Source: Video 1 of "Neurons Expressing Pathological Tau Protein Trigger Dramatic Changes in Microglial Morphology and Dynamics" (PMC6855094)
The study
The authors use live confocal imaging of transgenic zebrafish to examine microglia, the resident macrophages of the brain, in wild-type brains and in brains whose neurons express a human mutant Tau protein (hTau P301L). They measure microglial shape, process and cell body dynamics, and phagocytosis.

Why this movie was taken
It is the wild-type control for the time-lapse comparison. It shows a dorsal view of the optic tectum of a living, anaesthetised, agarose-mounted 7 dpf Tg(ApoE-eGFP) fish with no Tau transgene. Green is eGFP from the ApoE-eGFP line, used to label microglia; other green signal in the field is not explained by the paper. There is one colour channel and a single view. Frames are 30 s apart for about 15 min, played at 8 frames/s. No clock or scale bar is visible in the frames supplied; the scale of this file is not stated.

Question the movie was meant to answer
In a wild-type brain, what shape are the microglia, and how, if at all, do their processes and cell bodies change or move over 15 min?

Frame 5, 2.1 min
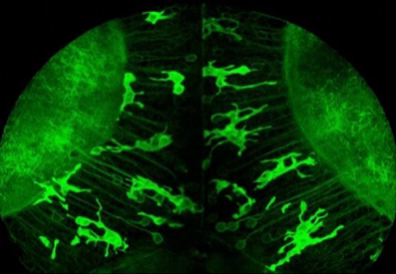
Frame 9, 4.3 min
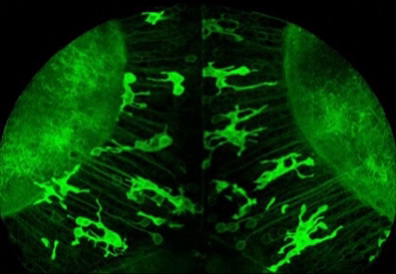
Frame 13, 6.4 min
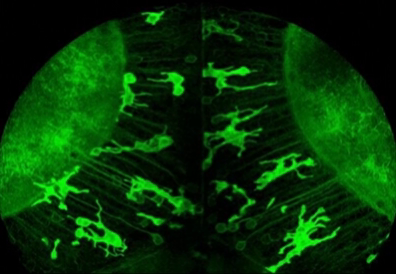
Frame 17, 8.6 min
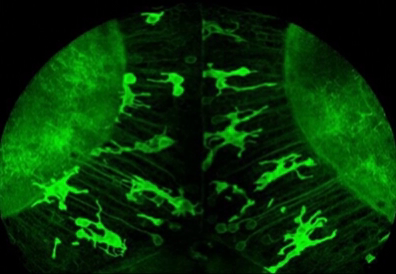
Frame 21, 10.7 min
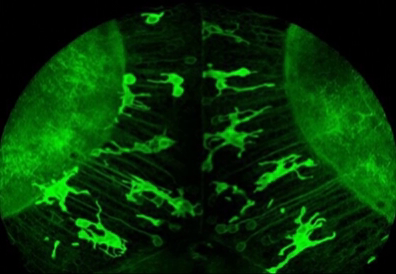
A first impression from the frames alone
A microglial arm tip grows out as a club, opens into a cup, rounds up, then notches again without being drawn to the body. Seen: the club extends on a thin stalk by 2.1 min and the stalk thickens by about 6.4 min. The tip forms a U near 10.2 min, becomes a dim-centred bulb about as wide as a neuronal cell body by 11.2 to 11.8 min, then is notched and later rounded again, still at the arm's end. Known: zebrafish microglia engulf many dying neurons at branch tips, and many cups abort. Inference: the tip repeatedly tests or cups a target without committing, perhaps a live or not yet engulfable neuron. The tip lies close to the apparent image join at the midline, so part of its outline could be cut off.

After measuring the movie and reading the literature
Microglial arm tip cups and is not withdrawn
In a healthy zebrafish brain, one microglial arm grows a club that opens into a cup and then becomes a pale-centred bulb, staying at the arm's end until the film stops, which resembles the known way these cells try to engulf dying nerve cells, although nothing in this film shows what, if anything, is inside.

First, what cannot be settled: the film has no neuron, death or phagosome marker and no depth, so whether anything sits in this tip is untested. The event is one tip in one cell of one fish, and none of 11 other microglial fields showed it by eye.

What is seen agrees with the first reader. A club runs out between frames 2 and 5 on a thin stalk and stays anchored, its drift-corrected lower edge at rows 166-169 through frame 26. At frame 20 the tip is a U with a notch 25-40 grey levels deep, against at most 6 before. Tip signal rises from 3183 to 5554 between frames 19 and 21 and ends at 6099, after a dip in frames 25-26. The bulb is about as wide as three measurable green cell bodies, with a shallow pale centre.

Four points cut against or correct the reading. The bulb's left edge is fixed at a midline join that cuts other cells and appears in the paper's own panels. The second notch is weak. The stalk thickens at frame 10, one frame after a neighbouring arm of the same cell reaches it, which the reader missed. I first thought that arm might feed the tip; the test did not support it. After contact the stalk follows the parent arm (r = 0.82), not the joining arm (-0.27), and the joining arm's loss is far too small to explain the gain.

The best explanation is an ordinary branch-tip cupping attempt in progress, about 55%. In zebrafish, such phagosomes form at the ends of long branches and about 40% of cups are aborted (PMC9674339). The main rival is an empty surveillance bulb, as in uninjured cord (PMC4553390). 'Without committing' and 'live neuron' go beyond the data: the cup is followed for 4.8 min only, the paper's Figure 3B shows drawing-in over 5-9 min, and Video 4 shows a labelled dying target still out on its branch at frame 24.

The source paper says only that wild-type processes monitor neighbours. Figure 1J holds this club unmarked, Supplementary Figure 1A a wild-type bulb unmarked, and Figure 4A a control scheme. This is a new case of a known kind. Left as new is one joining of two arms, in projection, with no shown role.

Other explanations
Surveillance bulb or lamella with no target (about 28%). For: bulbous-tipped processes that extend and retract over minutes in uninjured zebrafish (PMC4553390); shallow dim centre. Against: U-shaped notch, persistence over 4 min.
Depth, tilt or clipping effect (about 17%). For: left edge fixed at the join, slow drift. Against: notch and right rim are inside the image; soma and neuropil are steady at frames 19-21.
Repeated testing of a live neuron: a sub-case of the cupping reading, under 10%; target never seen, second notch weak (13-19 against 25-40).
Bleaching, saturation, duplicate frames: rejected for the main cup; mean brightness falls only 53.0 to 50.6, almost no pixels near saturation, no identical consecutive frames.

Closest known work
Nearest: PMC9674339 (opened by passage): zebrafish branch-tip phagosomes and aborted cups, 30 s imaging, branch extension 6.16 um/min. It defines an aborted cup as lasting at least 1.5 min and failing to close or being released. Differs: dying neurons labelled. Left as new: only the joining of a second arm of the same cell behind the tip, seen once; no passage found on it there.
PMC4553390 (opened by passage): bulbous-tipped processes in uninjured cord and bulbous phagocytic cups around ablated neurons. Differs: spinal cord, laser injury.
PMC6855094 (source): labelled tau neurons drawn in.
Not opened: Mazaheri et al. 2014 (cited in PMC9674339), PMC8128155 and PMC7963485 (search only). A 2012 paper I recall on bulbous endings at active tectal neurons did not come up in two searches: an untested lead.

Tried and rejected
Withdrawal to the body: none after drift correction. Global focus or gain change: soma and neuropil steady. Full repeated cycles: one clear notch, one weak. Joining arm as the source of the stalk signal: not supported. Target visible beforehand: none in frames 1-4. Search for the same event in other cells: 0 of 11 others, by eye. The same cell's upper-left arm has a dim rounded outline with a smaller loop inside from about frame 20, not quantified. Scale: rough figure estimate only, so distances stay in pixels.

